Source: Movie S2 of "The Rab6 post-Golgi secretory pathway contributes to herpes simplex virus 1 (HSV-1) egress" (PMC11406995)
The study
The authors use live-cell fluorescence microscopy to ask how newly made HSV-1 particles travel through cells and leave them, and whether vesicles marked by the small GTPase Rab6a are involved. Rab6a is an established marker of the Golgi and of secretory vesicles that bud from it.

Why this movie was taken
It shows a cell of a second type, a human MRC5 lung fibroblast, without productive HSV-1 infection, for comparison with infected cells. An HSV-1-based amplicon vector, grown with the helper virus HSV-1 OK14, makes the cell express EmGFP-Rab6a (green). Red is the channel for mRFP-VP26, a tag on the viral capsid; the authors class this cell as not productively infected because it lacks red signal in the nucleus. Single panel, merged colours, live oblique (inclined light sheet) microscopy, which lights a thin slice of the cell, at about 6 h after inoculation. No clock or scale bar is visible in the supplied frames; the frame interval is not stated.

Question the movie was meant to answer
Where in a fibroblast without productive infection is Rab6a found, and how does its distribution behave over time?

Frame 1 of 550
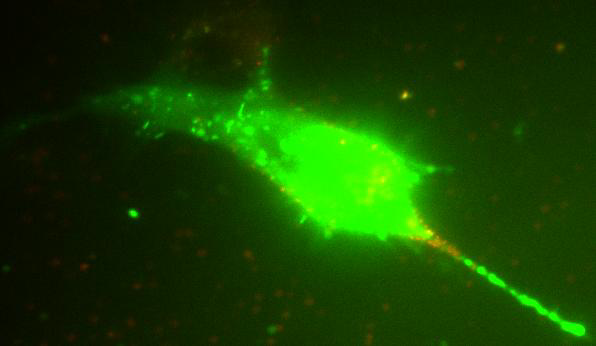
This MRC5 fibroblast carries a working secretory pathway, made visible by EmGFP-Rab6a expressed from the amplicon. In other cells, GTP-bound Rab6a sits on Golgi membranes and helps carriers form. Kinesin motors then move these carriers along microtubules to the cell surface, where they fuse, while dynein returns a smaller fraction (HeLa cells, PMC7710357). Rab6a also serves Golgi-to-ER recycling, and its GDP-bound form is held soluble in the cytosol. The movie asks where Rab6a sits and how it moves without productive infection, the baseline for judging whether virions use these carriers.

The cell is spindle-shaped, with a swollen body and long processes. Rab6a signal is strongest in the body, probably Golgi plus a cytosolic pool and overexpressed protein, but saturation there hides the Golgi and the nuclear outline. The broader process, being thinner and dimmer, resolves separate Rab6a-positive puncta and short rods, probably vesicles and tubular carriers; one still image cannot show their movement. The opposite process is thin and beaded, with Rab6a-positive swellings, perhaps packed membrane or varicosities of a retracting tail.

VP26-channel spots dot the cell margin, the base of the beaded process and the surroundings, and a larger patch shows through the bright mass on its thin-process side. A neighbouring cell with little Rab6a has similar faint signal around a dark, nucleus-like gap, so inoculum capsids or autofluorescence could explain it. No nucleus-shaped capsid accumulation is evident, consistent with the authors' classification, though saturation could mask a weak one.

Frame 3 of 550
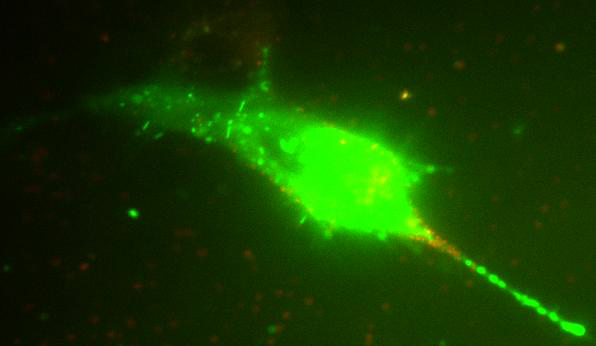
The Rab6a-positive membranes in the broad process are already rearranging, while the cell itself holds its shape. Near the process base, one compact spot now appears as a longer rod. Several neighbouring puncta have changed shape or position, whereas the rods along the process's lower edge barely move. Stretching of a tubular carrier along a microtubule could explain the rod, but so could a carrier turning or moving into the illuminated slice. Three frames are too few to assign a direction or to show exocytosis.

At the process-facing edge of the cell body, a crescent-shaped Rab6a compartment now stands apart from the bright mass. It is probably Golgi or a large Rab6a-positive endomembrane. Rab6a signal has dropped overall, probably through bleaching, so the crescent was likely there before and hidden by saturation. The sharper beads in the thin process may have the same cause rather than fragmentation.

Most VP26-channel spots stay put, so they give no sign of capsid transport.

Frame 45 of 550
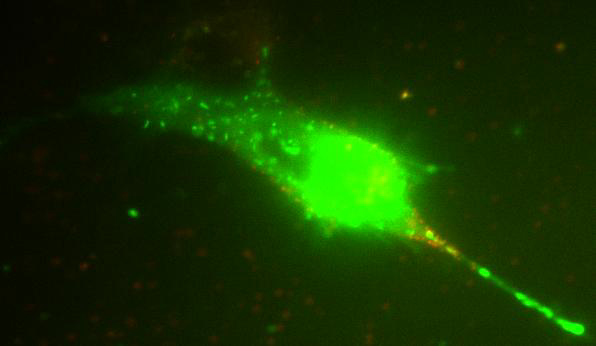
The fibroblast runs Rab6a carriers in both directions along its processes without productive infection. In the broad process some puncta travel outward from the base in fairly straight runs, while others move toward the cell body, and the long rods near the base give way to scattered short carriers. Directed runs broken by pauses fit motor transport on microtubules. In HeLa cells kinesins carry most Rab6 vesicles outward and dynein returns a minority (PMC7710357). Fusion at the surface is not seen.

The crescent compartment beside the cell body remodels too: it becomes lobed, then broken-looking, then a flat bar, and finally a compact curve again. Such plasticity suits Golgi-derived or endosomal membrane better than a rigid body.

In the thin process, beads travel toward the tip and toward the body at the same time, meet, and join, leaving fewer, larger swellings linked by a fine thread. Two-way transport therefore explains the larger swellings better than passive pearling of the tube. The tip stays in place. The saturated area shrinks by about a quarter, probably through bleaching, because an immobile spot off the cell fades as well. The VP26-channel spots away from the cell remain fixed.

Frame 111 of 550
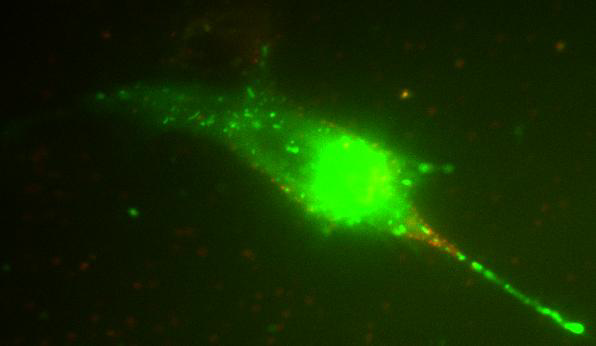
The fibroblast keeps moving Rab6a carriers both ways, and their meeting and parting shapes the beads of the thin process. There, one body travelling inward from the outer half and others travelling outward converge on a resident swelling, making one large body by about frame 75. It stretches and splits by about frame 90, and a piece runs back to the process base by about frame 111. The swellings are thus temporary meetings of mobile membrane, not one-way coarsening.

The side protrusion is supplied from the cell body. An arriving Rab6a body elongates with membrane already there, and an outer part moves off toward the protrusion's end, reaching it by about frame 92. A second carrier then follows from the body and merges with the inner part at about frames 100 to 108, leaving one inner and one outer body. In the broad process, puncta run outward and inward, while the crescent stays compact, so its remodelling has slowed.

Discrete Rab6a compartments emerge around the cell body and near the thin process's base as the saturated area shrinks. Bleaching probably unmasks many of them, so they need not be newly formed. The VP26-channel spots there show no clear co-movement with Rab6a.

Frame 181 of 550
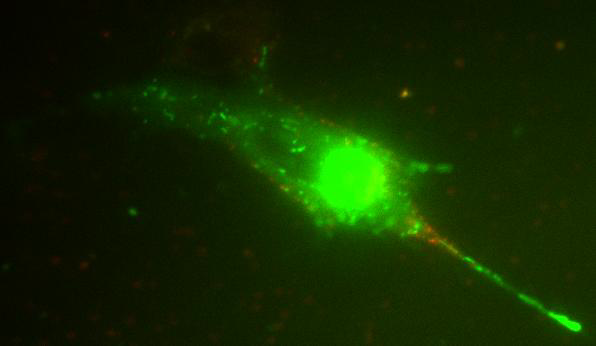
The fibroblast keeps its Rab6a carriers moving, with no lasting net shift toward either end of the cell. Puncta in the broad process run both ways and regroup into looser clusters, some well along it. In the thin process, many carriers head outward; a large bead also moves outward until about frame 157, reverses, and meets outbound carriers near frame 177. Such a reversal fits opposing motors on one cargo.

The side protrusion receives another carrier. It reaches the inner body at about frame 140, emerges beyond it by frames 150 to 156, and joins the outer body by about frame 168. The strand beyond the inner body is therefore an added carrier meeting the outer body, rather than two halves re-joining.

The crescent stays in place as a short bar, then ends as two touching pieces. This could be fission, but its earlier lobed shapes recovered, so a fold or tilt is equally possible.

As bleaching shrinks the saturated area, a dim oval bordered by Rab6a puncta shows more clearly beside the crescent. It is probably the nucleus, with the bright mass a juxtanuclear Golgi region. An infected Vero cell in the same study has this layout, with VP26 filling a Rab6a-poor oval beside a compact Rab6a mass. No VP26 accumulation is evident within this one.

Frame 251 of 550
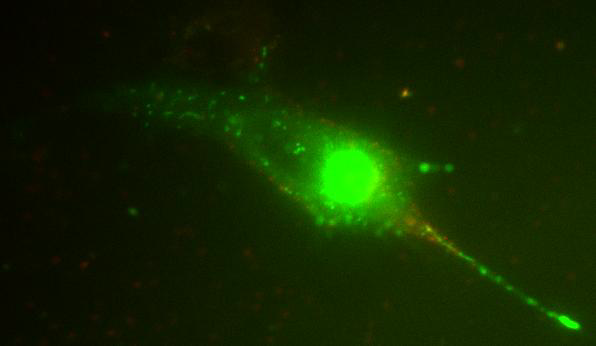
The fibroblast keeps delivering Rab6a membrane to and past its local stores, without a lasting shift in overall distribution. The crescent's two touching pieces become a row of about three spots. A separate carrier then crosses the dim oval from the broad-process side and reaches the row at about frames 244 to 250. The tight cluster at the end is therefore the row drawn together plus an arriving carrier. The row itself strengthens the fission reading, although thin, unresolved links remain possible, and none of its pieces has yet left.

In the side protrusion, the strand gathers into the outer body. Another carrier then arrives from the cell and merges with the inner body at about frames 194 to 206, and the inner body brightens by about half despite bleaching. Both bodies then hold their positions. Delivery and fusion or tight clustering, followed by stalling, explain the growth better than local swelling.

The thin process's long stretches again give way to beads, with fast carriers running outward near frames 205 to 217 and inward near frames 234 to 251, while its terminal swelling persists as a probable store. Puncta in the broad process spread out and sometimes line up in rows, as carriers sharing microtubules would. The VP26-channel spots still show no clear co-movement with Rab6a or nuclear accumulation.

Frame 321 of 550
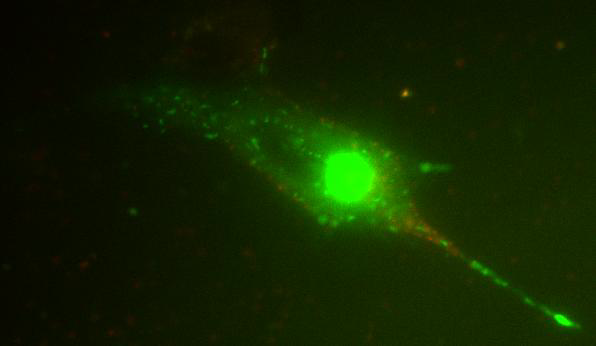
The fibroblast loses its crescent compartment as pieces leave it in opposite directions. From about frame 254 one small spot, perhaps the carrier that had just arrived, moves off to the bright mass. One end of the crescent detaches and travels across the dim oval to its far edge by about frame 290, where it meets another body. The rest rounds up, dims, and ends as a blurred patch with small puncta strung toward the mass. Fission is therefore visible here, and its products move both toward the broad process and toward the central pool, although part of the compartment may also have left the illuminated slice.

The two bodies in the side protrusion hold still for most of the interval, then the outer one spreads into a dimmer strand that reaches the inner one. Membrane can probably extend or pass between them. In the thin process, beads again give way to longer segments. The outer part of the terminal swelling draws back over about frames 262 to 280, leaving a tapered body while the fine tip stays put. Rab6a membrane thus moves back within the process, so the swelling is a changeable store.

Rounder Rab6a bodies beneath the bright mass barely move, unlike the travelling puncta in the broad process, and may be endosomal or swollen Golgi-derived compartments.

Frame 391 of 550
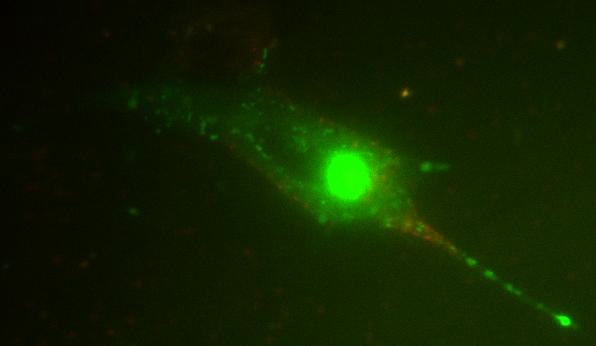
The fibroblast keeps its Rab6a carriers moving, and one rounder compartment alternates between rest and travel. A round body moves from the far edge of the dim oval onto it by about frame 330, stays almost still until about frame 384, then travels back to the edge and joins a row of puncta there. It could include the piece shed by the crescent, but it came from a group of bodies, so its identity is uncertain. A Rab6a body over the oval does not exclude a nucleus, because carriers can pass above or below one.

The bodies beneath the bright mass become fewer and fainter, so their stillness held only for a while. They may have broken up, shed Rab6a or left the illuminated slice. No crescent re-forms, which favours lasting breakup over a passing fold.

In the side protrusion, the strand gathers into a separate outer body again by about frame 338. In the thin process, one bead travels inward from the outer part to mid-process by about frame 372 and stalls, as longer segments give way to a few separate beads. The terminal swelling persists, smaller and rounder. Carriers in the broad process regroup, some lining its lower edge, probably along shared microtubules. The VP26-channel signal shows no nuclear buildup.

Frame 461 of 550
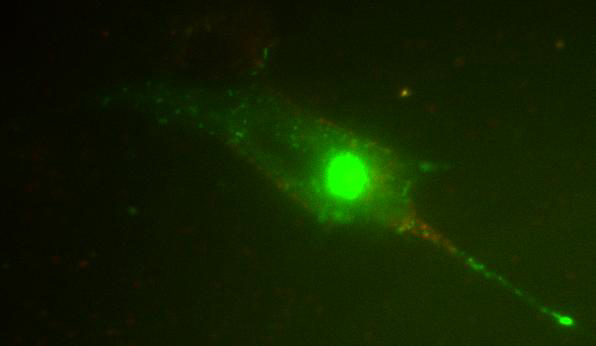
The fibroblast still traffics Rab6a membrane through all its extensions, and its pools there remain interchangeable. One compact carrier moves inward along the broad process's lower edge and meets a second body at the rim of the dim oval near frame 430. They briefly appear as one bright spot, then as a looser cluster, so the carriers may fuse or only pass close together. Elsewhere in the broad process, runs go both ways and some puncta lie farther out, without a sustained outward flow.

In the thin process, beads moving inward gather with a stalled one, leaving a thin thread with a clump toward its base. The terminal swelling persists, slightly elongated, so membrane is redistributing along the process while its end retains a store.

In the side protrusion, the long-lived inner body loses nearly half its signal, well beyond the bleaching of an immobile spot off the cell, and the outer one fades to a faint strand. They probably lost membrane or Rab6a, or moved out of the illuminated slice. Late in the interval, short rods appear at the nearby cell margin; they could be tubular carriers, but no link to the fading bodies is visible.

The blurred patch beside the dim oval now resolves as small puncta, which fits a cluster of carriers or fragments. The VP26-channel signal still shows no nuclear buildup.

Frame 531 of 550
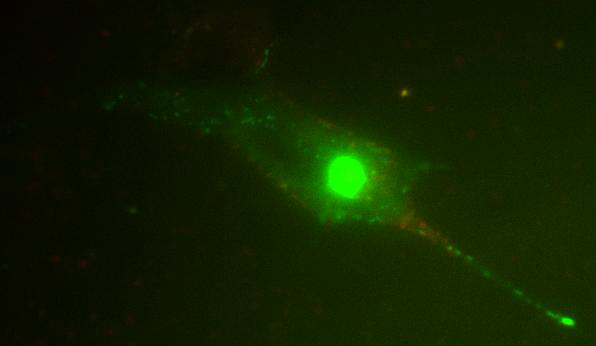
The fibroblast still shuttles Rab6a carriers throughout the interval, while its dominant Rab6a pool stays anchored in the cell body. That pool only shrinks slightly in apparent size, probably through bleaching, and its saturation still prevents a firm Golgi identification.

In the broad process, scattered puncta end as looser groups, including a row near its base and a few short rods at its far end. Runs go in both directions, and carriers lie near the tip, but neither sustained accumulation nor fusion is visible there. In the thin process, traffic now runs mainly inward: beads leave the basal clump one after another toward the cell body, leaving spaced beads and short segments. Dynein-like transport would move cargo this way if microtubule plus ends point to the tip, but their polarity is not shown. The terminal swelling persists, again suggesting a lasting end store.

The side protrusion's inner body fades further to a faint remnant, and the rods near it disappear. Above the broad process, separate Rab6a pieces become a longer curved strand, perhaps a tubule in a fine extension of this cell or a neighbour. Small puncta beneath the bright mass grow more distinct, through movement or reduced glare. The VP26-channel signal still shows no nuclear buildup.

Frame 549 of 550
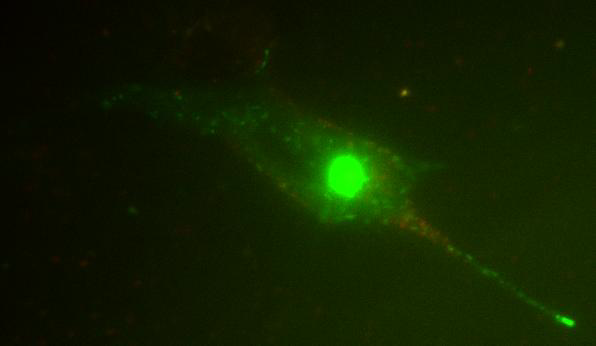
The fibroblast ends the movie still moving small Rab6a carriers around a central pool that stays put. Puncta rearrange even between closely spaced samples, while the cell outline and saturated mass barely change. The row near the broad process's base loosens, and more puncta now lie between it and the central pool, along the dim oval's edge. A few of these can be followed over short runs toward the pool, so at least some Rab6a membrane is moving inward, though none is seen to fuse with it. Beneath the mass, the string of spots gives way to scattered puncta and a short bar, so these membranes remain mobile too.

In the thin process, beads moving outward and inward converge on a small mid-length clump, while the terminal swelling persists. The curved strand above the broad process hardly changes.

Without productive infection, then, Rab6a occupies a dominant juxtanuclear pool, probably Golgi, plus peripheral carriers that travel both toward and away from it, with local stores that such carriers feed and draw on. The VP26 channel shows no nuclear buildup or clear co-transport, and fusion at the surface remains unproven.

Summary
This fibroblast keeps Rab6a on a large central membrane pool and on small carriers that travel both ways through its extensions. In other cells, Rab6a helps form Golgi-derived carriers, which kinesins move along microtubules toward the surface (PMC7710357); it also serves Golgi-to-ER recycling. No clock is shown, so times are frame numbers.

At frame 1, saturated signal fills the cell body, while puncta and rods occupy the broad process. By frame 111 the central pool looks smaller and separate compartments appear around it, probably because bleaching unmasks them: an immobile spot off the cell falls to about one ninth over the movie. In the thin process, beads travelling in opposite directions meet, join and part, while a terminal swelling persists. Carriers enter the side protrusion from the cell body by frame 108, near frame 140 and by frame 206, and build up two bodies that hold still and fade strongly after about frame 400. A crescent compartment becomes a row of spots by frame 240; after frame 251 one piece crosses the dim oval and another spot moves to the central pool. At frame 549 a compact round pool remains beside the oval, with faint puncta in the periphery.

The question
The movie largely answers this. Without productive infection, Rab6a occupies a dominant pool beside a dim oval, probably Golgi next to the nucleus, plus carriers in the broad process and stores in the narrow extensions (frames 1, 111, 251). The pool stays anchored while carriers move. About 190 straight runs can be followed around the oval and in the broad process, split almost evenly between outward (103) and inward (89), with no outward accumulation of puncta. The VP26 channel shows no nuclear buildup, unlike the infected Vero cell of Movie S1, whose nucleus is filled. This agrees with the authors' classification.

Saturation and the absence of a Golgi marker prevent firm identification of the pool. Without a scale or frame interval, carrier speed is unknown. Fusion at the surface is not shown. One overexpressing cell cannot establish what is typical.

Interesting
1. The thin process keeps a bright Rab6a end swelling whose outer part draws back at about frames 262 to 280 while a faint tip remains. The VP26-channel cluster at the process's base also shifts slightly toward the cell body, mostly after frame 300. Confidence is moderate that the swelling is a changeable store and low that the tail is retracting. A membrane dye and an exocytosis reporter would test both.

2. VP26-channel signal persists at the thin process's base and behind the central pool, on the side away from the oval. A neighbour with little Rab6a shows similar faint signal. It could be inoculum capsids in endosomes, or autofluorescent lysosomes. I am confident of the signal, not its identity; it shows no co-movement with Rab6a beyond channel crosstalk. Mock-inoculated cells, LAMP1 labelling and capsid immunostaining would separate these.

3. Runs split evenly between outward and inward, although most Rab6 vesicles in HeLa cells move outward (PMC7710357). Inward carriers could be reversals, Golgi-bound retrograde traffic, or endosomes carrying overexpressed Rab6a. Confidence is high for two-way movement and moderate for the ratio, because crowded puncta can be mislinked. Microtubule plus-end and endosome markers, at lower Rab6a expression, would test this.

